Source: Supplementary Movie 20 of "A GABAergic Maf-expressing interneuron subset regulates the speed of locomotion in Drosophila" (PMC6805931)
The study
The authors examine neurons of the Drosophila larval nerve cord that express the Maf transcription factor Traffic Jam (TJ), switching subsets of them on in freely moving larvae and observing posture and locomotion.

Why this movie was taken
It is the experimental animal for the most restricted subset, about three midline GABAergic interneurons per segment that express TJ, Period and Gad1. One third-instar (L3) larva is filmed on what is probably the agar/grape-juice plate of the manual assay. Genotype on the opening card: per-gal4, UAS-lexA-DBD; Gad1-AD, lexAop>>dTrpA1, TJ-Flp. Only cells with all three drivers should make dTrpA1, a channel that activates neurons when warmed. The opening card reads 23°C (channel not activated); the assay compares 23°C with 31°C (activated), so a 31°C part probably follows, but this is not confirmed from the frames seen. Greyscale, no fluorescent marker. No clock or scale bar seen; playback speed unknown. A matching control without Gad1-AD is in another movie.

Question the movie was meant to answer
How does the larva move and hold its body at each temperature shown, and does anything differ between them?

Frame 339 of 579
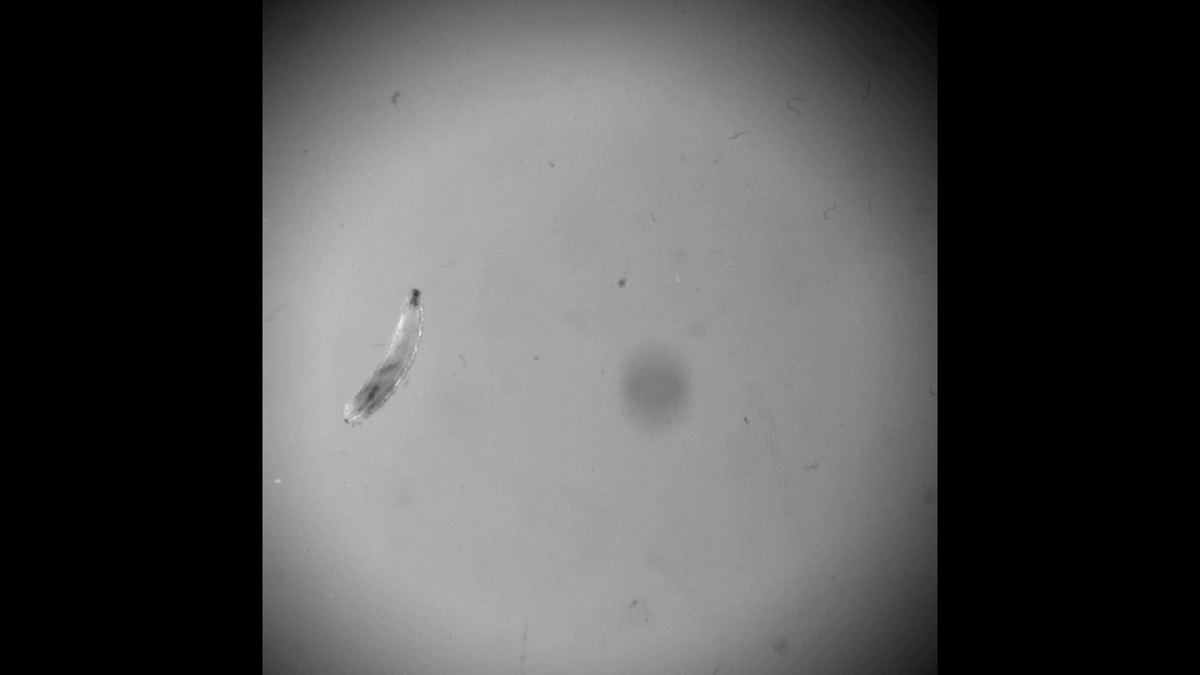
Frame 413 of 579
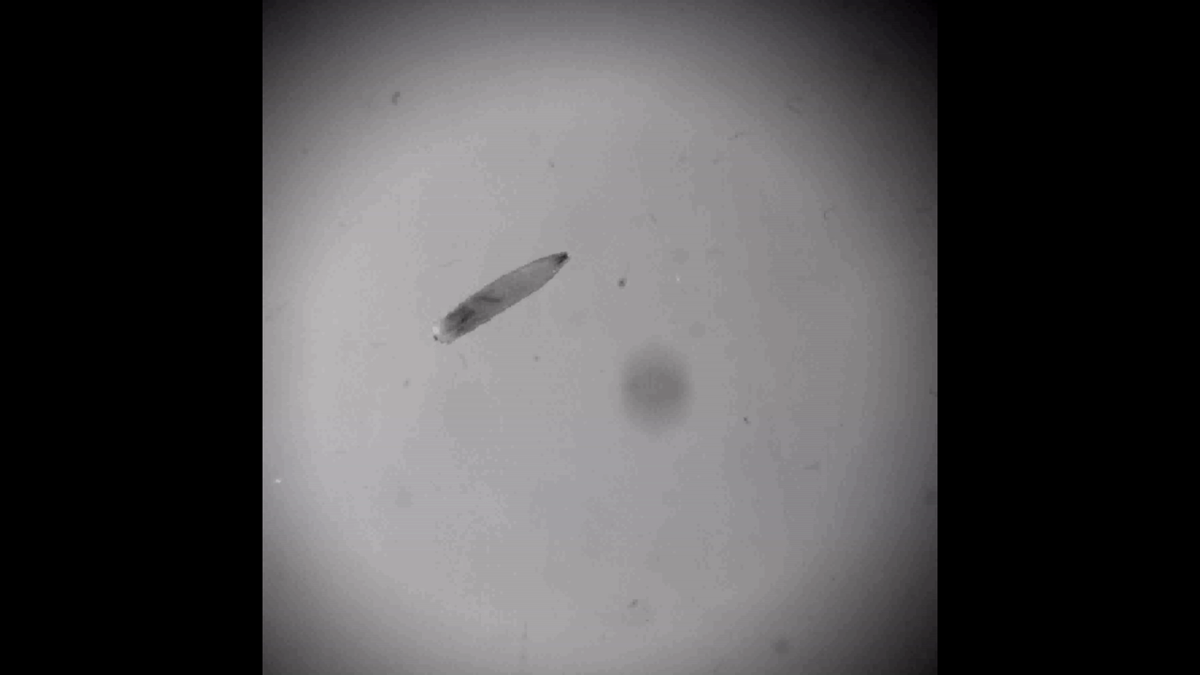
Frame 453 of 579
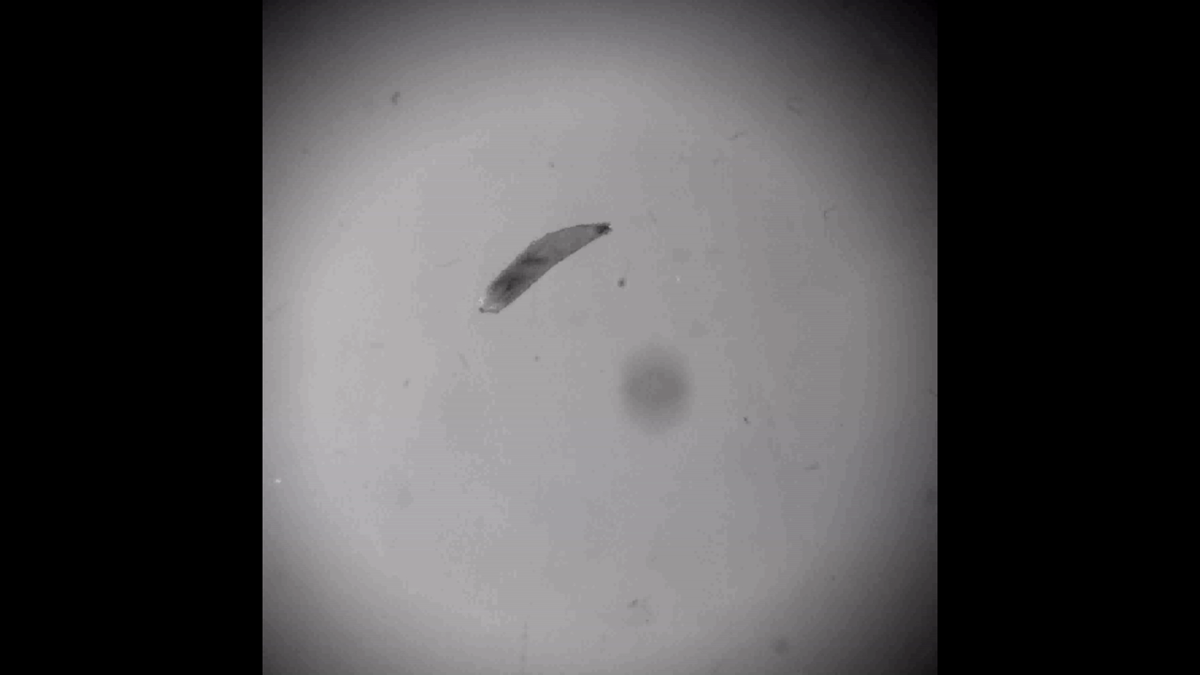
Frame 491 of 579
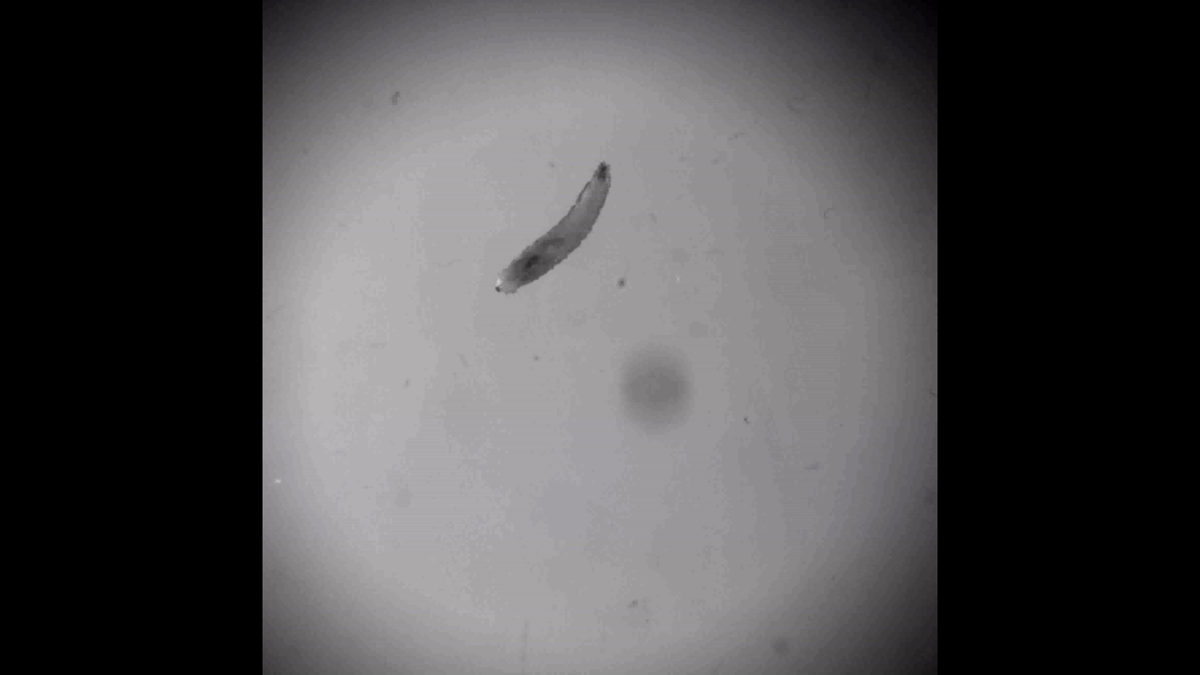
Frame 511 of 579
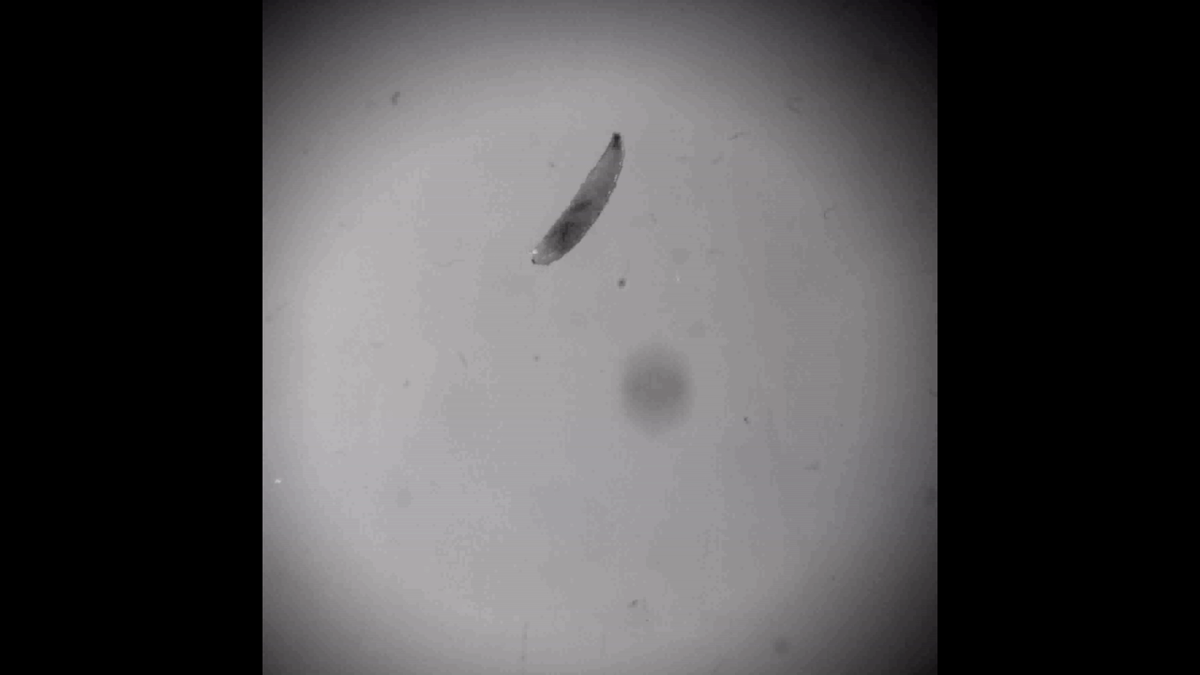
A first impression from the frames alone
Stride interval within runs does not shorten at 31°C, as if the normal warm speed-up were cancelled. Seen: the 31°C runs keep strides mostly 12-14 frames apart, close to the roughly 14-frame baseline at 23°C. The matching control without Gad1-AD goes from about 16 to about 10 frames. Established: wild-type larvae crawl faster when warmed, up to about 30°C. Inference: the driven GABAergic midline cells may lengthen each cycle by about as much as warmth shortens it, so a run that looks normal may already be a slowed run. This is separate from the interruptions between runs. It rests on one recording per condition, possibly at different playback speeds.

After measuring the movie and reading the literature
Unchanged stride timing reflects an unusually fast baseline
When warmed, this one larva spaced its few back-to-back strides about as closely as one of two warm control larvae, so the stride timing that seemed stuck probably reflects an unusually quick room-temperature clip, while most of the lost steps lie in long gaps between strides.

A larva crawls by waves of contraction, each starting with a forward step of the tail. Warm larvae normally step more often. The first reader thought that switching on three GABAergic midline neurons per segment cancelled this speed-up inside otherwise normal runs. The deciding test, many larvae at a known frame rate, is missing: there is one larva per clip, and wave speed along the body was not measured.

At 23°C the tail steps every 13.8 frames. At 31°C the twelve intervals range from 11 to 32 frames, mean 18.7. Only five of twelve are 14 frames or less, mean 12.4, and never more than two in a row. There is hardly a sustained run, and choosing short intervals fixes much of the answer. The first two steps closely follow codec refreshes.

Some evidence favours the reader. Control Movie 19 shortens from 15.4 to 11.0 frames, a larger change, and this larva's short warm intervals are 13% longer than that control's (p=0.04). A small slowing within runs is therefore not excluded.

Full cancellation is not supported. Posture matching suggests that the 31°C part runs near 23.5 frames per second, though the figure's seconds may come from the same file. At 24, control Movie 14 gives 34 and 56.5 waves per 30 s at 23 and 31°C, close to the controls plotted in the paper. This larva's 23°C clip gives 52, above every 23°C point plotted for its genotype. Its short warm intervals give 58, like Movie 14 (p=0.62). The odd item is the 23°C clip. Movie 19's 23°C run is too fast as well, so fast playback of both clips remains possible, although codec refreshes are equally spaced at both temperatures.

The tail step narrows on warming 0.77-fold here and 0.79-fold in Movie 19, also with matched sampling. Smaller steps could contribute. Seven of twelve intervals are long gaps with the tail nearly still; in sampled frames the head is bent or pulled back in five. That the neurons cause these gaps is inference.

The paper plots the population result: waves rise from about 30 to 44, against 30 to 58 in controls, and speed barely rises (Fig. 8a, 8d). The speed-up is reduced, not cancelled. Near-complete cancellation in smooth runs is reported for the whole TJ+ GABAergic set (Fig. 6); the larva of Movie 15 agrees, 25 to 26.5 frames. Control of larval speed through time between waves is known from PMC10409504. What is left is a modest question: do these three cells act mainly on the gaps?

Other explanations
1) Driven cells lengthen each cycle and cancel the warm speed-up (the reader's idea), about 15%. For: ratio 0.90 against 0.71 in Movie 19; 13% longer warm intervals. Against: no difference from warm Movie 14; narrower tail step; Fig. 8a rises from about 30 to about 44 waves, so the speed-up is reduced, not cancelled, in the population. A slowing of about 13% within runs is not excluded.
2) 23°C clips of Movies 19 and 20 played about 1.6 times too fast, about 25%. For: both 23°C clips (2 of 2) exceed the plotted counts, while Movie 14 does not. Against: the same codec refresh spacing at both temperatures, which assumes one camera and export setting. If true, true 23°C strides were about 22-24 frames and the finding vanishes.
3) Codec damage making false steps, about 3%; affects the first two steps of 13.
4) Weak channel expression in this animal (the paper says about 30% looked unaffected), about 2%; the clip's total rate is below both warm controls.

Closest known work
PMC6805931 (source, opened): same genotype and temperatures; fewer waves and lower speed than warm controls; does not separate intervals within runs from gaps.
PMC10409504 (opened, passages): nearest other paper. Third-instar speed is set mainly by time between waves, controlled by GABAergic A31c/A26f neurons; different neurons, no warm-against-cool comparison in the passages read.
PMC4559423 (opened, passages): thermal activation of glutamatergic GVLI neurons lowers crawling speed and the proportion crawling; different cells.
Left as new: only the unproved suggestion that these three cells act on gaps rather than on steps, from one larva.

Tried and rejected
Whole-frame difference peaks as a stride measure: they follow codec refreshes. The 15-85% rise time fell from 5.75 to 4.5 frames in Movie 20 and 5.25 to 4.0 in Movie 19, but single values ran to 11.5 across long intervals, so width at half height was preferred. A source frame-rate test from motion cadence returned no output and was not repeated. Movie 21 not tracked. Movie 17 strides too irregular to weigh.

